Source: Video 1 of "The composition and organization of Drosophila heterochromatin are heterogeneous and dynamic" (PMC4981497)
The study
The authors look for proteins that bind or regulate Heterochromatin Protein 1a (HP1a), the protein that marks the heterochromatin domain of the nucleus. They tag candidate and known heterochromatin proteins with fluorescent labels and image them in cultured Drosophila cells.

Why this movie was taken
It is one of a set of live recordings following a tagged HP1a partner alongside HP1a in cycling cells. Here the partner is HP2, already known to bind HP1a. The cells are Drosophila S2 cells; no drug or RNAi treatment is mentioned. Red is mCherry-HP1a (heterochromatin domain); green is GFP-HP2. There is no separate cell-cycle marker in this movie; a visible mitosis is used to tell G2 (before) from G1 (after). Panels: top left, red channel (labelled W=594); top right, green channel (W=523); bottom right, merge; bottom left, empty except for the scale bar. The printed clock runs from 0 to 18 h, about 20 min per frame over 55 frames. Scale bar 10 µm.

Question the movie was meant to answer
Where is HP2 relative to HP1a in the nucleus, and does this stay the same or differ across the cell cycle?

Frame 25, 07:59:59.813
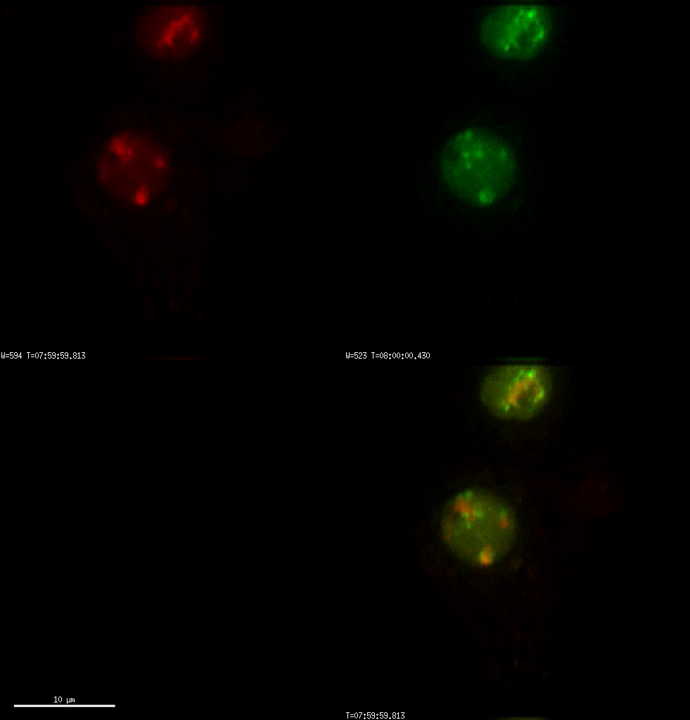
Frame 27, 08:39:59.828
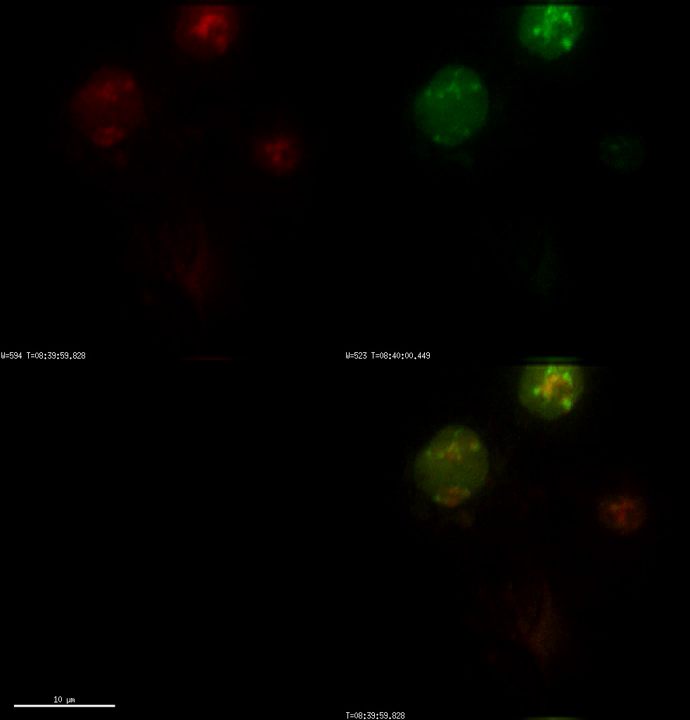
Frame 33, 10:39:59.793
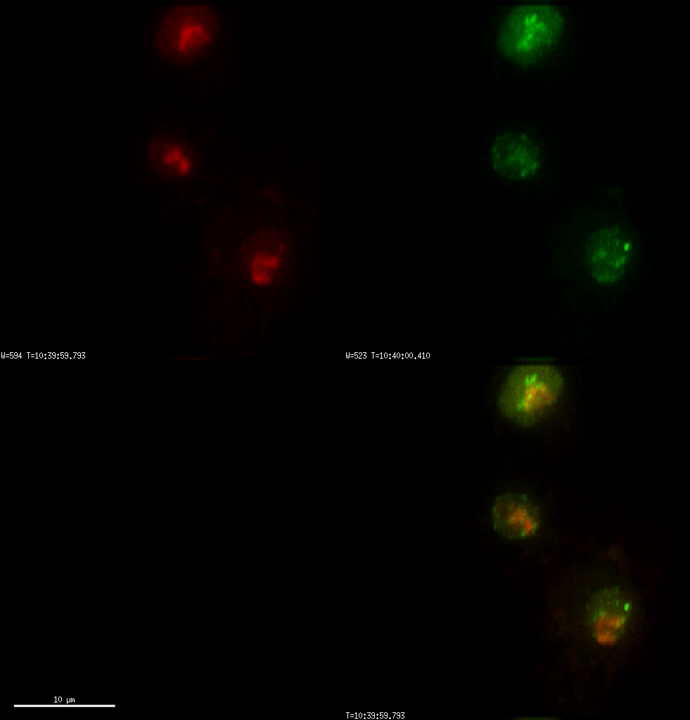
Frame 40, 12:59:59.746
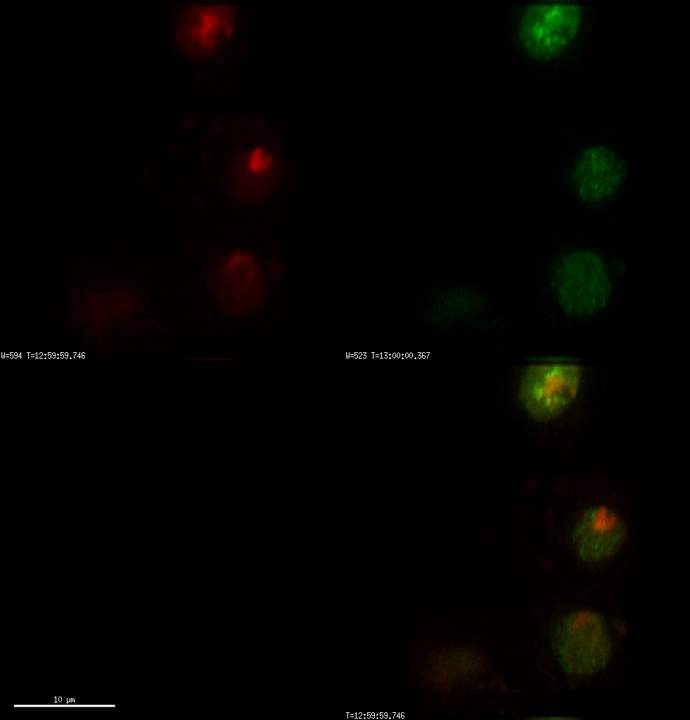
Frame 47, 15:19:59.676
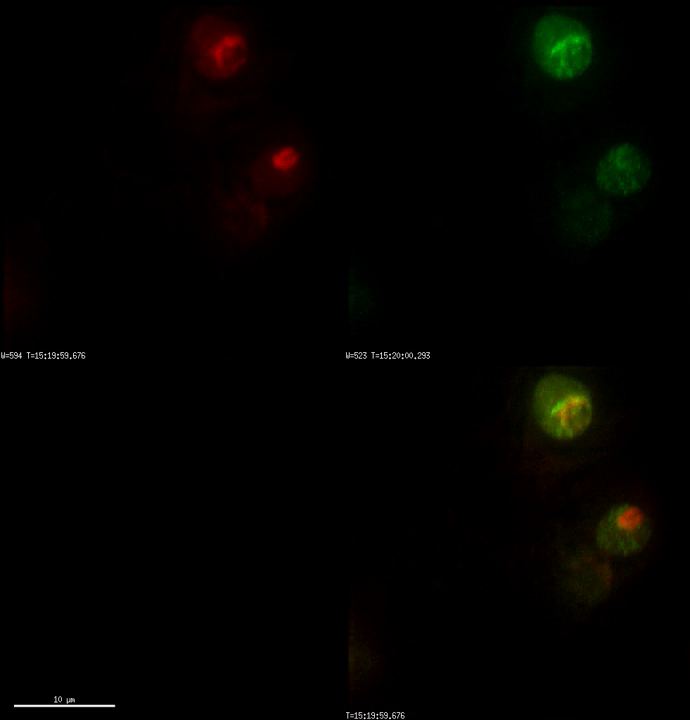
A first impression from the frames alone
HP2 loses its enrichment on the HP1a domain in G1, after first reloading, although HP1a stays compact. Seen: before mitosis HP2 forms strong foci on and beside HP1a. After division it still has foci in and around HP1a at frames 33-34. By frames 38-40 it is a finely speckled nuclear pool, no denser over the sharp HP1a block than elsewhere (the notes measured about 1.3 to 1.5-fold in the parent and about even here). Established: HP2 binds the HP1a chromoshadow dimer, so constant binding would predict that HP2 follows HP1a at every stage. Inference: HP1a is necessary at most; HP2 binding is gated by cell-cycle stage, through modification or competition from other partners. A falling HP2 level in growing nuclei may contribute. This is the movie's most direct answer to its question, but it comes from one lineage.

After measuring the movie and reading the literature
HP2 briefly spreads off heterochromatin after division
In both daughters of the one fly-cell division filmed, the protein HP2 first reloads on HP1a-marked heterochromatin, then one to four hours after division is nearly evenly spread through the nucleus (one daughter) or only weakly enriched (the other) while HP1a stays compact, and then partly returns; the timing suggests the start of DNA replication, but the movie cannot show that.

HP2 binds HP1a, so the simple expectation is that it follows HP1a throughout. After the single division in this movie, it does not. No test here shows the cell-cycle phase, and one prediction of my preferred explanation failed.

Before division HP2 is about 1.4-fold denser on the HP1a domain than elsewhere in the parent nucleus. Both sisters reload it, to about 1.7 (D1) and 1.5-fold (D2). At frames 37-40 both have fallen: D1 to 1.28, D2 to 1.08. So 2 of 2 sisters dip, but only D2 becomes nearly even. D1's HP1a contrast meanwhile rises from 3.0 to 4.4; D2's does not. The fall survives changes of threshold and use of medians. Enrichment then partly returns in both, by 0.18, so this is a dip, not a lasting G1 state.

A bright neighbour stays near 1.6, though part of that excess comes from its central position, since a radial correction brings some of its frames near 1. Odj daughters (2 of 2, same measure) of similar GFP signal hold about 1.8 to 3-fold for hours. Lhr daughters (2 of 2, a cruder measure) also stay enriched. Too little HP2 is unlikely as the cause, because enrichment is highest when the signal is lowest. HP2 exceeding a limited number of sites is not excluded, as D2's enrichment falls when its signal is high.

The paper's SuUR movie carries PCNA. There PCNA becomes granular about 1 h 40 min after HP1a reforms and later gathers on HP1a. Frames 37-40, at 2.3 to 3.7 h, would be early S by that clock, and published HP2/PCNA images show nucleus-wide HP2 in early S. Against this, HP2 does not become more granular outside HP1a during the dip; it does so only late, in D1. D2 also falls slightly early. I put S-phase entry at about 50% and a change before S at about 25%. HP1a presence alone does not set HP2 enrichment in these two nuclei; modification or competition is untested.

The source paper has most of this. It reports HP2 foci outside heterochromatin in S, citing a late panel of this movie, draws HP2 without broad overlap in S, and proposes HP1a modification as a gate. It skips frames 34-53 and measures nothing. What remains is a measured dip and partial return in two sisters. HP2, PCNA and HP1a imaged together over several divisions would decide the phase.

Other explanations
1. Change before S, within G1 (the reader's reading): about 25%. For: D2's early fall; no rise in HP2 granularity at the dip. Against: frames 37-40 are late for G1 by Video 2. Modification and competition were not tested at all.
2. HP2 level or dilution: about 10%. For: D2's E is negatively correlated with its signal (rho -0.74) and D1's E with area (rho -0.67); dim cells at unknown phase have low or variable E (M 0.99-1.45, L 1.17-1.89). Against: E is highest when signal is lowest (D1 mean 28-36, E 1.7) and D1's E does not follow signal (rho -0.12). A 'low HP2' cause would need the opposite sign. Rising HP2 filling a limited number of HP1a sites, with the excess staying nucleoplasmic, is not excluded. Odj at similar GFP signal keeps E 1.8-3.1, but its binding may differ.
3. Imaging artefact (focus, overlap in depth, noise): about 15%. For: D2 at frame 40 and after 45 is blurred; N's control is weakened by its radial result. Against: both sisters, HP1a sharp in D1, robust to threshold.

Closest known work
PMC4981497 (source, opened; nearest): same movie. Same: reloading, broad early overlap, later HP2 foci outside HP1a, S-phase cartoon without broad overlap, HP1a modification as possible gate. Left as new: only the measured dip and partial return at frames 35-42, in 2 sisters of 1 division.
PMC9917439 (SUMM4/SUUR, opened): SUUR colocalizes with PCNA through endo-S. Same kind of replication-linked behaviour; different protein and polytene cells; no HP2 in the passages read.
PMC3641051 (fission yeast, abstract only): Swi6 and Chp1 delocalize in S. Differs: there the HP1 protein itself leaves; here HP1a stays.
Mendez et al. 2011 (cited by source; not found in the search; not opened).

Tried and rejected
Automatic tracking jumped between nuclei; those numbers were discarded except N and correctly tracked D1 frames for the radial check. Odj measurement failed twice for code reasons and was redone. The Lhr measure uses a ring around the domain, not the same mask as HP2, so it is weaker support. Bleaching, channel shift and HP1a threshold do not explain the fall. A predicted rise in HP2 granularity at the dip was looked for and not found. Speckle persistence cannot be followed at 20 min per frame.

